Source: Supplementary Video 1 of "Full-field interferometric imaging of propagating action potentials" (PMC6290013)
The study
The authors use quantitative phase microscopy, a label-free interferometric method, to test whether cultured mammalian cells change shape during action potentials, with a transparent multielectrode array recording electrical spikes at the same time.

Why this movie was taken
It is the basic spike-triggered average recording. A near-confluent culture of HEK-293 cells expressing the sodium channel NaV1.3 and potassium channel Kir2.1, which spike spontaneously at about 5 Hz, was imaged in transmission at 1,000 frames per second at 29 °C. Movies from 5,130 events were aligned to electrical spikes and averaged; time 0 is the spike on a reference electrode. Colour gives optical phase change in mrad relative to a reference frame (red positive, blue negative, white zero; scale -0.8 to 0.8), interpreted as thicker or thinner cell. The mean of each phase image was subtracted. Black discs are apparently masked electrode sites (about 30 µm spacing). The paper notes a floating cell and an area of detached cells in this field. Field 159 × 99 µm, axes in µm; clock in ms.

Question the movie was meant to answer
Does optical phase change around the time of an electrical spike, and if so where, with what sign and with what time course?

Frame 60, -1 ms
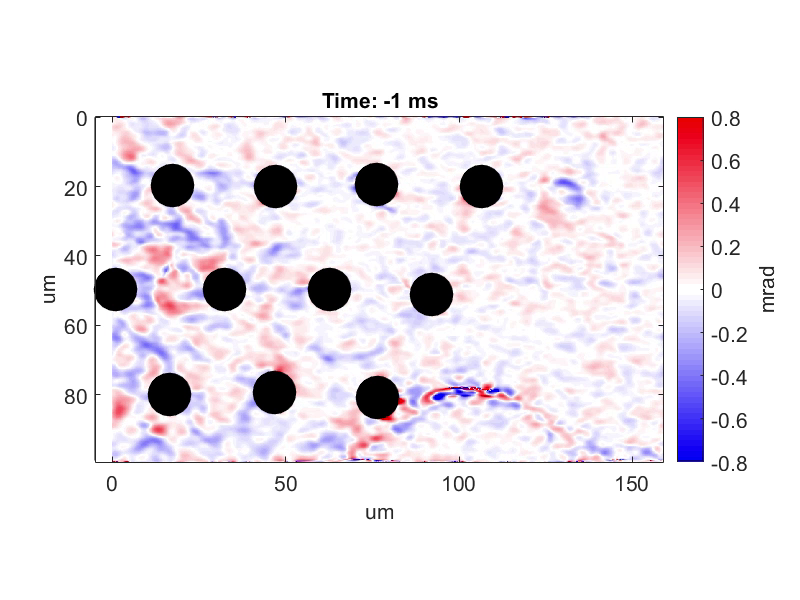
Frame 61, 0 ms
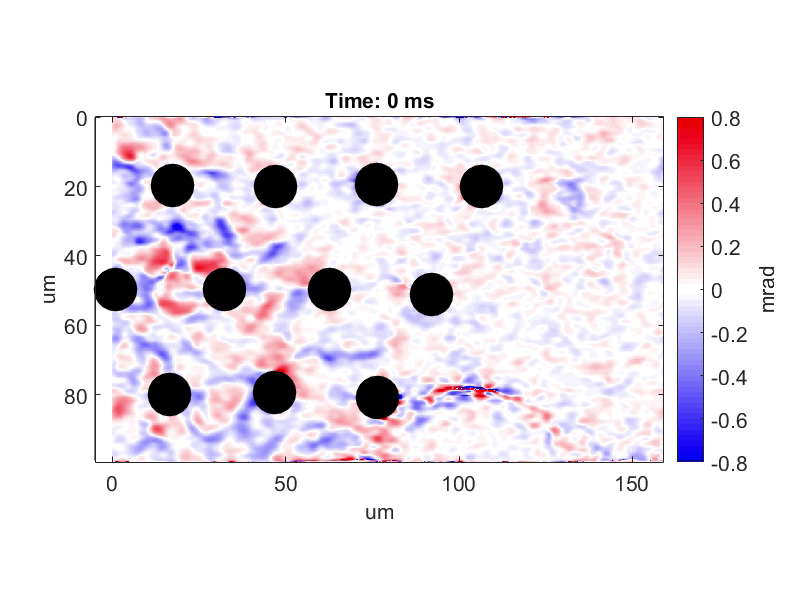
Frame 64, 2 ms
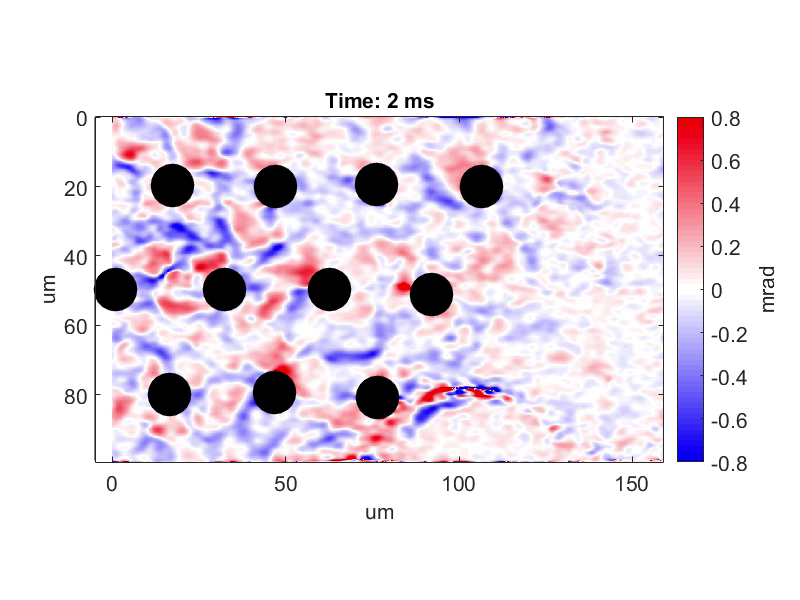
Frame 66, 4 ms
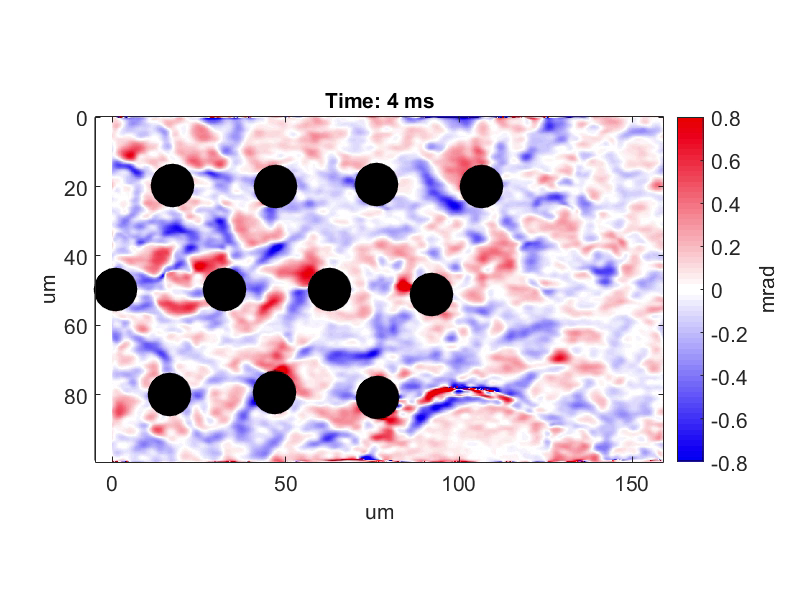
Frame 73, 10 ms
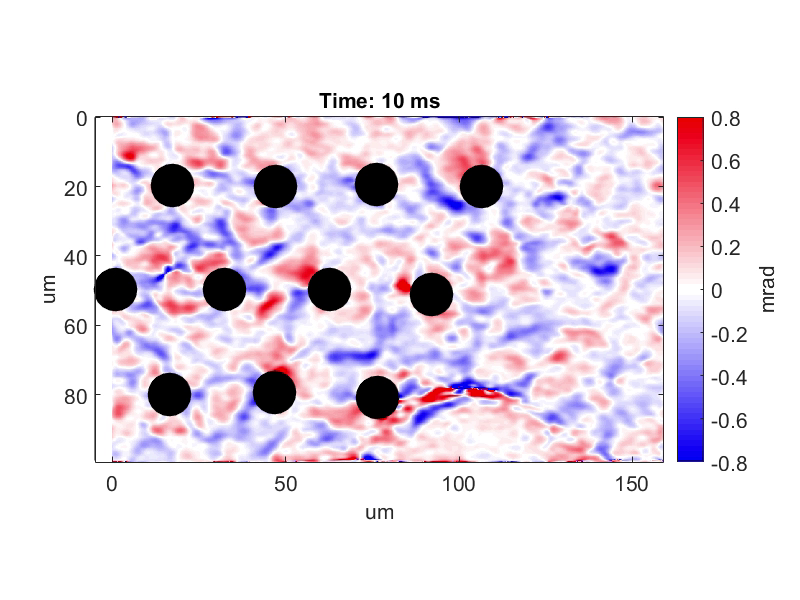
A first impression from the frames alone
One fixed pattern of adjoining thick and thin regions rises and falls without sign reversal. Seen: broad thick patches lie beside narrow thin bands, strengthen in place, hold through about 10 ms and fade in place with no overshoot. Half recovery takes 50 to 60 ms against a rise of about 4 ms. Inference: each cell moves along one preferred deformation, as if voltage-dependent tension rounds it against fixed cortex and adhesions. The pattern argues against uniform swelling, but slow repolarization and viscous recoil are not separable here.

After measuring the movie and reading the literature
Spiking cell layer flexes in one fixed pattern
During each averaged electrical spike, neighbouring spots in the cell layer get optically thicker or thinner in one nearly fixed pattern that rises in about 5 ms and half fades over about 55 ms without reversing; the paper already shows this and explains it as cells changing shape with voltage.

When this sheet of spiking HEK cells fires, its optical thickness changes in a mosaic of small zones, some up and some down. The first reader said the mosaic is one fixed pattern that grows and fades in place. At the scale of the field, that is right. For single cells it is untested, because this movie shows no cell outlines.

I converted colours to mrad and removed repeated frames, leaving 298 images. I chose strong zones from the second averaged spike and followed them through the first. In 122 of 123 responding patches, at least 98% of strong pixels kept their sign; 35 of 158 usable patches did not respond strongly enough to count. The chance control before the spike was 48%. Local rise takes about 4.7 ms, and half recovery comes about 55 ms after half rise. After correcting for the travelling spike, one mode holds 89% of variance and the next 3.5%. One other movie, of another field, shows the same.

Three results limit the claim. Thick zones are not broader than thin zones; both have a median width near 3.5 um. Thick and thin parts of the same patch fell within 10 ms of each other in only 36 of 67 patches, so mirror-image timing is seen in field averages but not locally. A leftover mode exceeds 10% of signal in 17 of 123 patches. Noise and drift may explain the last two.

The interpretation is partly supported. Steady opposite signs exclude uniform swelling. One fixed map fits any fast, linear response to voltage, so it does not prove tension, and sideways shifts of edges would look alike. On the paper's cell outlines, some cells rise inside and fall at the margin, but some zones seem to cross borders. Slow recoil is not needed, since the paper's voltage trace falls at least as slowly, though in other cells at another temperature.

The source paper already reports this: opposite signs, centre-up and edge-down cells, timing, a signed map, a constant sign per pixel, and the tension argument. Figs 4 and 5 add only methods, and supplementary pictures could not be seen. What I add is counting.

One leftover is not in the paper. The one detached area, which should stay still, goes positive by 0.05 mrad with the spike. As each image was forced to zero mean, the cells may lose a little phase overall. It is one region in one movie, and light or cells at its edge could cause it.

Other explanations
1. Uniform swelling or ion/water entry (about 0.05). For: it would follow the spike. Against: it cannot give stable plus and minus zones of similar size; the paper calculates ion and water effects too small and osmotic entry too slow and opposite in sign at the centre.
2. Viscous recoil sets the slow fall (about 0.1). For: fall much slower than rise. Against: patch-clamp voltage also falls slowly, and the paper notes its tail is slightly longer than the phase tail. Those were other cells at 25 C, so a small recoil is not excluded.
3. Sideways shifts of thickness edges instead of rounding (about 0.25 as a contributor). For: the paper reports some cells with one side up and the other down; it gives the same paired pattern. Untested: no static phase image of this field.
4. Zero offset from whole-frame mean subtraction (real, but only an offset). For: the detached area moves +0.05 mrad with the spike (correlation 0.92), so weak reds and blues have uncertain sign. Against it as the whole cause: pattern rms is 0.16 mrad.
5. Several local modes or time courses (about 0.15 as a real minor feature). For: leftover mode above 10% in 17 of 123 patches; patch half-falls range 45-73 ms and an early-tail level in the first spike correlates with a late level in the second, r 0.84, though the shared template and a common zero could inflate this. Against: median leftover is near noise, and much of the global second mode is a slow drift.
6. Noise or colour clipping (under 0.02): pre-spike control 48%, clipping about 0.1%.

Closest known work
PMC6290013 (the source, opened) is the nearest: same pattern, timing, opposite signs and tension explanation. What is left as new is only a formal count of modes and sign retention, which is rigour and not a new phenomenon. PMC7675976 (passages opened): micromotion of HL-1 cardiac cells in brightfield, with pixelwise templates allowing upward and downward excursions on two sides of a moving membrane; different cells, calcium reference, no phase map. PMC3877367 (abstract only): introduces the spiking HEK line; no deformation. A later neuron study by the same group is recalled from memory; the id I tried (PMC7229674) is not in the open collection, so it was not used.

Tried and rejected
General opposite-sign rebound: not found (0% of pixels to 70 ms), though 5 of 123 patches end below -5% of peak. Several comparable modes: not found at field scale, where the second mode is 3.5%; weaker locally. Thick zones wider than thin: median widths equal. Matching thick and thin fall times patch by patch: failed to show agreement (36 of 67). Pattern made by clipping or repeated frames: rejected. Supplementary Fig S2: could not be displayed.

